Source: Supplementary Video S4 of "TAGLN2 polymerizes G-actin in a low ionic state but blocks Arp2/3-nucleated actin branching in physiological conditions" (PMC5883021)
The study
The authors mix purified actin with recombinant TAGLN2, a member of the transgelin family, in low-salt (G-) or high-salt (F-) buffer and use biochemistry and microscopy to test what TAGLN2 does to actin. They also study TAGLN2 in cultured cells and T cells.

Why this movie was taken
It is one of a set of four comparing actin with and without TAGLN2 in each buffer. This one is the high-salt buffer with TAGLN2. There are no cells: purified non-muscle actin (0.2 µM), labelled with the fluorescent dye Atto488 (bright in the greyscale image), was pre-incubated with unlabelled TAGLN2 (0.4 µM) before F-buffer was added, on a coverslip coated with NEM-treated myosin II. TAGLN2 itself is not visible. Single circular field, fluorescence microscopy (the paper mentions confocal and TIRF for these experiments). Frames are about 10 s apart; the printed clock runs from 0 to about 24 min 51 s. Scale bar 2 µm.

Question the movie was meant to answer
How does labelled actin behave over time in high-salt buffer when TAGLN2 is present, in terms of the number, length and arrangement of any structures seen?

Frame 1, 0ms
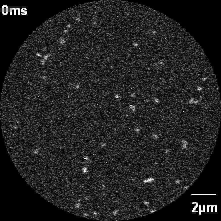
This is a reconstituted actin system with no cells. Actin monomers in high-salt F-buffer slowly form small, unstable nuclei, which then elongate mainly from their barbed ends. NEM-treated myosin II binds filaments without walking on them, so it holds them near the coverslip where growth can be followed. At 0.2 µM, actin is only slightly above the barbed-end critical concentration known from other work (about 0.1 µM) and below that of the pointed end, so unaided nucleation should be rare and growth slow. The unlabelled TAGLN2, at twice the actin concentration, was mixed in before the salt. The experiment therefore asks whether it changes how many filaments form, how long they get, and whether they stay single or join into bundles.

At the start of the recording, actin is mostly unassembled or too sparse to resolve. A few dozen separate Atto488-actin spots are scattered over the surface, most near the resolution limit, with a few short rods of up to about 0.8 µm and one small cluster. No long filaments or network are present. The rods are probably short filaments already captured by myosin, but the round spots could equally be oligomers, small aggregates or adsorbed actin. Whether they elongate will help distinguish these.

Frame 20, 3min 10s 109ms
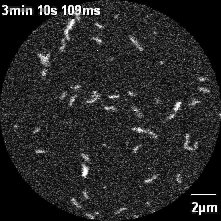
Actin is now polymerising on the surface. Many of the original spots have become rods of about 0.5 to 1.5 µm, so a good share of them were short filaments or growth-competent seeds rather than inert aggregates. Visible growth is modest over the first 100 s, then clearer, with new short filaments appearing mostly after about 2 min, especially near the centre.

Lengthening is not only subunit addition. The filament on the right appears between 30 s and 1 min already nearly 1 µm long, so it probably landed from solution before extending to about 1.7 µm. Two central spots extend toward each other and meet, giving a roughly 2 µm structure, and a row of spots at the upper left fills in to about 3 µm. These could be annealing, simple overlap, or one filament becoming fully captured. One early rod barely lengthens. The brighter segments may be overlapping or bundled filaments, but TAGLN2's role cannot be judged without the actin-only movie.

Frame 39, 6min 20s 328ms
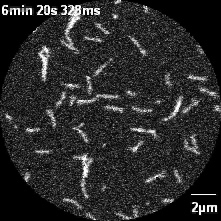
Actin has moved from scattered seeding into steady elongation, with filaments still being added. Most are now about 1 to 2 µm long, and several keep one end in place while the other advances 0.4 to 0.6 µm. That is roughly one subunit per second, close to the 0.6 to 0.9 per second that published barbed-end constants predict at this actin concentration (PMC4375888), so simple polymerisation can explain most of this growth.

Filaments also arrive ready-made: a nearly straight rod over 1 µm long appears above the lower-left cluster at 6 min 10 s, probably landing from solution. Its upper end looks forked at 6 min 20 s, most likely because a loosely held end is swinging. A filament left of centre changes tilt repeatedly, suggesting that few myosin tethers hold it.

Joining makes the longest structures. Two central filaments close their gap by 5 min 50 s, forming a line of about 3.3 µm, and segments at lower left link into a similar length. Annealing and overlap remain indistinguishable. Brighter, wider stretches at the upper and lower left probably contain several filaments. TAGLN2 could bundle them, but it binds F-actin weakly (about 7 µM) and bundled it only at 16 to 24 µM in other work (PMC8060441), so at 0.4 µM chance overlap is at least as likely. Most filaments remain separate.

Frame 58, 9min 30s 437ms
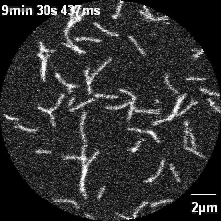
The actin is shifting from separate filaments towards a sparse connected network, mainly because existing filaments grow into their neighbours. Two filaments at the upper centre lengthen from about 1.3 to 2.1 µm, or 1 to 2 subunits per second, so barbed-end growth has not visibly slowed. A few short rods hardly change, including one at the left that had been growing and stopped at about 6 min 30 s; such ends may be paused, blocked or damaged.

Growth produces Y- and T-shaped contacts. Left of centre, an oblique filament extends until it reaches a shorter upright one and stays in contact. With no Arp2/3 complex added, these are probably crossings or crosslinks, not nucleated branches. The filament captured above the lower-left cluster at 6 min 10 s pivots on its lower end and lengthens to about 2 µm by 7 min 10 s. It then joins the cluster by about 8 min 30 s, making a nearly 7 µm line.

At the right, two filaments converge into a brighter shared stretch. TAGLN2 crosslinking could hold such contacts, but myosin pinning overlapping filaments to the surface could look the same.

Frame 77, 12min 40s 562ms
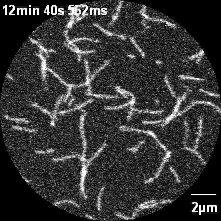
The actin is now linking up faster than it is adding filaments, as continued elongation brings ends and sides together. Two lower-right filaments grow toward each other, meet by 11 min 40 s and form a line of about 7.5 µm. The upper-centre pair closes a gap of nearly 1 µm, and a long arch forms at the right edge. Such end-to-end joins could be annealing or overlap.

Free ends still gain about 0.8 µm in this interval, near 1.6 subunits per second. That is above the 0.6 to 0.9 expected at 0.2 µM, so monomer is probably not yet limiting. The left-hand rod that had stalled starts growing again at about 11 min 40 s, so at least that end was paused and not permanently blocked. A filament left of centre now bridges the upper-left cluster and the central Y, and the arm at the top of that cluster lengthens by about 0.8 µm. Two new spots suggest continued capture or nucleation.

Lateral association is selective. The right-hand thick stretch persists, and parallel filaments at the lower edge brighten, consistent with bundling or overlap. In contrast, one filament of the close right-hand pair swings away by 12 min 40 s, pivoting near its lower end, so proximity alone does not mean stable crosslinking.

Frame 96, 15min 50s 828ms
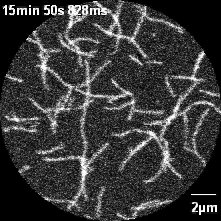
The actin has become a largely connected network, as free ends keep growing into filaments already held on the surface. Two spots at the upper centre become rods of about 1.2 µm, and a lower-left end gains about 0.8 µm. That is still roughly 1 to 2 subunits per second, so monomer does not yet look limiting.

Joining has larger effects. By 15 min 20 s the long upright filament reaches the central Y, making a line of about 11 µm; at the right, filaments connect the rim to the thick stretch and the lower arch. A filament of about 3.5 µm appears between 14 min 50 s and 15 min 20 s, far too fast for subunit addition, so it was probably captured from solution.

Some contacts remain labile: a descending upper filament touches the Y, then separates, and the left bridge shifts to a lower junction. Persistent thick stretches fit TAGLN2 crosslinking, but myosin tethering plus overlap could also produce them.

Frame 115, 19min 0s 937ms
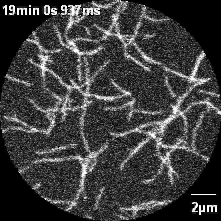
The actin is now remodelling its connections as much as growing. At the upper right, a short rod crossing the thick stretch swings about that crossing, sweeping out a smeared fan at 17 min 20 s, then lines up with a filament advancing from the upper centre. By 18 min 30 s they form a line of about 6 µm. Thermal motion of a weakly tethered filament explains the swing, since NEM-myosin generates no force.

Elongation continues: two free ends on the left advance steadily, at nearly 2 subunits per second, so monomer is not obviously limiting. Filament is also lost locally. A rod near the bottom that had grown steadily to more than 2 µm loses about 1 µm in no more than 20 s, just after 15 min 50 s, then regrows at about 1.5 subunits per second. Loss that abrupt points to breakage, perhaps from light damage, and the new end can evidently add subunits.

The thick stretch extends toward the central arch, merges with it, then splits again into strands at that end, while the arch's right limb shifts to a lower-right filament. This suggests a loose group of several filaments with reversible contacts, compatible with weak TAGLN2 crosslinking or simple overlap. A close parallel pair at upper left stays unzipped.

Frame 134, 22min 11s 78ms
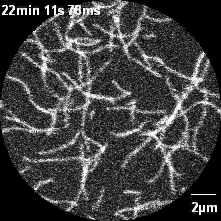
The actin is still growing, but it now mostly thickens, joins and rearranges a network already in place. Free ends at the upper centre and lower left gain about 1 µm, so monomer is not clearly depleted. At the left edge two filaments become one curved line of about 5 µm by 21 min 11 s, and a lower-left filament bends up to reach the long upright line. A short filament shows beside the lower-rim group by 20 min 21 s and lies apart as a 1.3 µm rod by 20 min 41 s, captured from solution or swung out of that group.

The right-hand thick stretch straightens and becomes roughly one and a half times brighter as neighbouring filaments gather into it, the best evidence here for progressive lateral association. Yet it still frays toward the central arch, and near the rim a strand swings almost parallel to it without merging. At the upper left a thick segment thins just as a strand appears beside the neighbouring arch, suggesting a filament peeled away and re-associated. Such exchange fits weak, reversible crosslinks, but the matching actin-only movie also has thick stretches by this time, so tethered overlap without TAGLN2 may be enough. The field-wide dimming at 20 min recovers, so it was not depolymerisation.

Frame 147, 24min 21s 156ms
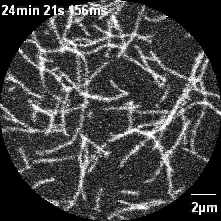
The actin is now exchanging partners while it keeps growing: visible filament length still rises by about 5 µm per minute across the field, and the network stays connected as individual links turn over. The central arch's left limb first lines up with the upper strand of the right-hand thick stretch. It then loses that alignment and by 23 min 41 s runs through the junction below into the lower-right filament, making a new peaked line. The thick stretch meanwhile stays bright and straightens, so a multi-filament core outlasts its changing ends.

Other links are lost. A thin connector on the upper-left side of the thick stretch lets go by 23 min 21 s and its freed end swings away. The curved left line separates into two segments at 22 min 31 s, and their ends extend past each other. The joining seen at 21 min 11 s was therefore probably overlap and not annealing, although breakage is possible.

Persistent thick stretches with labile contacts could reflect weak TAGLN2 crosslinking. However, actin alone in the same buffer also forms thick, lasting stretches on this myosin surface, so tethered overlap can produce them without TAGLN2. There is no sign of net disassembly.

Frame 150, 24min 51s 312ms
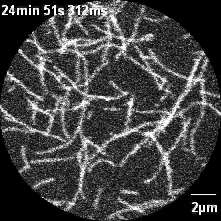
The actin keeps swapping partners inside a network whose overall extent is steady. At 2 subunits per second an end would gain only about 0.16 µm in these 30 s, so the larger shifts are filament movement. The central arch's left limb leaves the lower-right filament by 24 min 41 s and realigns with the upper strand of the thick stretch, so the peaked line was a temporary contact. The limb's other end now meets a short oblique filament.

At the left, a filament end swings about 1 µm to reach the long upright line. A curved strand about 2 µm long appears below the central junction within 10 s, probably captured or swung out from a neighbour.

The thick stretch persists throughout. By the end, scattered spots have become a connected network of single filaments and a few thicker stretches. Myosin tethering of overlapping filaments can account for this, because the actin-only field ends in a similar network with at least equally thick stretches. TAGLN2 may add weak crosslinks, but its low reported affinity for F-actin (PMC8060441) makes a large contribution unlikely at 0.4 µM.

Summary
In F-buffer, purified actin forms scarce nuclei that elongate mainly at barbed ends, while NEM-myosin holds the filaments near the glass without generating force. At 0 min there were only scattered spots and a few rods up to about 0.8 µm. By 3 min many spots had lengthened, and by 6 min 20 s most filaments were about 1 to 2 µm, with a few joined lines above 3 µm. Well-followed free ends gained about 1 subunit per second at first and about 1.5 to 1.9 from 6 to 19 min, while other filaments appeared too quickly for growth alone and were probably captured from solution. From about 9 to 16 min, growth and capture brought ends and sides together, giving a largely connected network by 15 min 50 s. After 19 min growth continued, but swinging, separation and re-contact were conspicuous, and a thick stretch on the right gathered neighbours and persisted to 24 min 51 s. One rod lost about 1 µm abruptly at 16 min and regrew. No net disassembly was visible. TAGLN2 was unlabelled, so its part in these contacts is inferred.

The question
With TAGLN2 in F-buffer, actin filaments became more numerous, longer and more connected. Sparse spots and rods (0 min) became separate filaments (6 min 20 s), then a network with lines up to about 11 µm (15 min 50 s), though the longest include several filaments. A few thicker, probably multi-filament stretches were clear at 22 min 11 s and 24 min 51 s, among many single filaments.

The matching actin-only movie follows the same course. Traced ends there grow at a similar 1.1 to 1.6 subunits per second, and thick stretches make up about 12% of the filament length at the end, against about 11% with TAGLN2. So neither faster growth nor extra bundling by TAGLN2 is evident. The TAGLN2 field holds about twice as many objects early (27 against 12 at 0 min, 35 against 16 at 3 min) and about twice the filament length until 12 min 40 s, narrowing to about 160 against 130 µm at the end. That difference is present in the first frame and rests on one field each, so it hints at more seeds but may be only field or start-time variation.

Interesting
First, thick stretches coexist with close parallel pairs that stay unzipped, and their ends fray and re-associate. Because actin alone also forms thick stretches, and TAGLN2 binds F-actin with an affinity near 7 µM and bundled it only at 16 to 24 µM (PMC8060441), tethered overlap is the simpler cause here. Fairly sure of the behaviour, moderately sure of the cause. Test with labelled TAGLN2 at 0.4 to 20 µM and an actin-binding mutant, with and without myosin tethers.

Second, traced ends add about 1.5 to 1.9 subunits per second with no late slowing up to 19 min, although constants measured on NEM-myosin and without tethers predict only 0.6 to 0.9 at 0.2 µM actin (PMC4375888). Actin-only ends do much the same, so TAGLN2 need not be responsible; the active monomer concentration or the rate constants of this labelled non-muscle actin may differ. Low to moderate confidence, since only a few ends were traced. Kymographs across actin concentrations would test it.

Third, growth arrest can be reversible. A rod at the left stalled from about 6 min 30 s to 11 min 30 s and then resumed, whereas the free arm beside the central Y stayed fixed from about 13 min to the end. Barbed ends on NEM-myosin are known to pause occasionally (PMC4375888), and light damage could add lasting blocks or the break seen at 16 min. Sure of the pause, unsure of the cause. Vary light dose and myosin density, and add second-colour actin to locate growing ends.

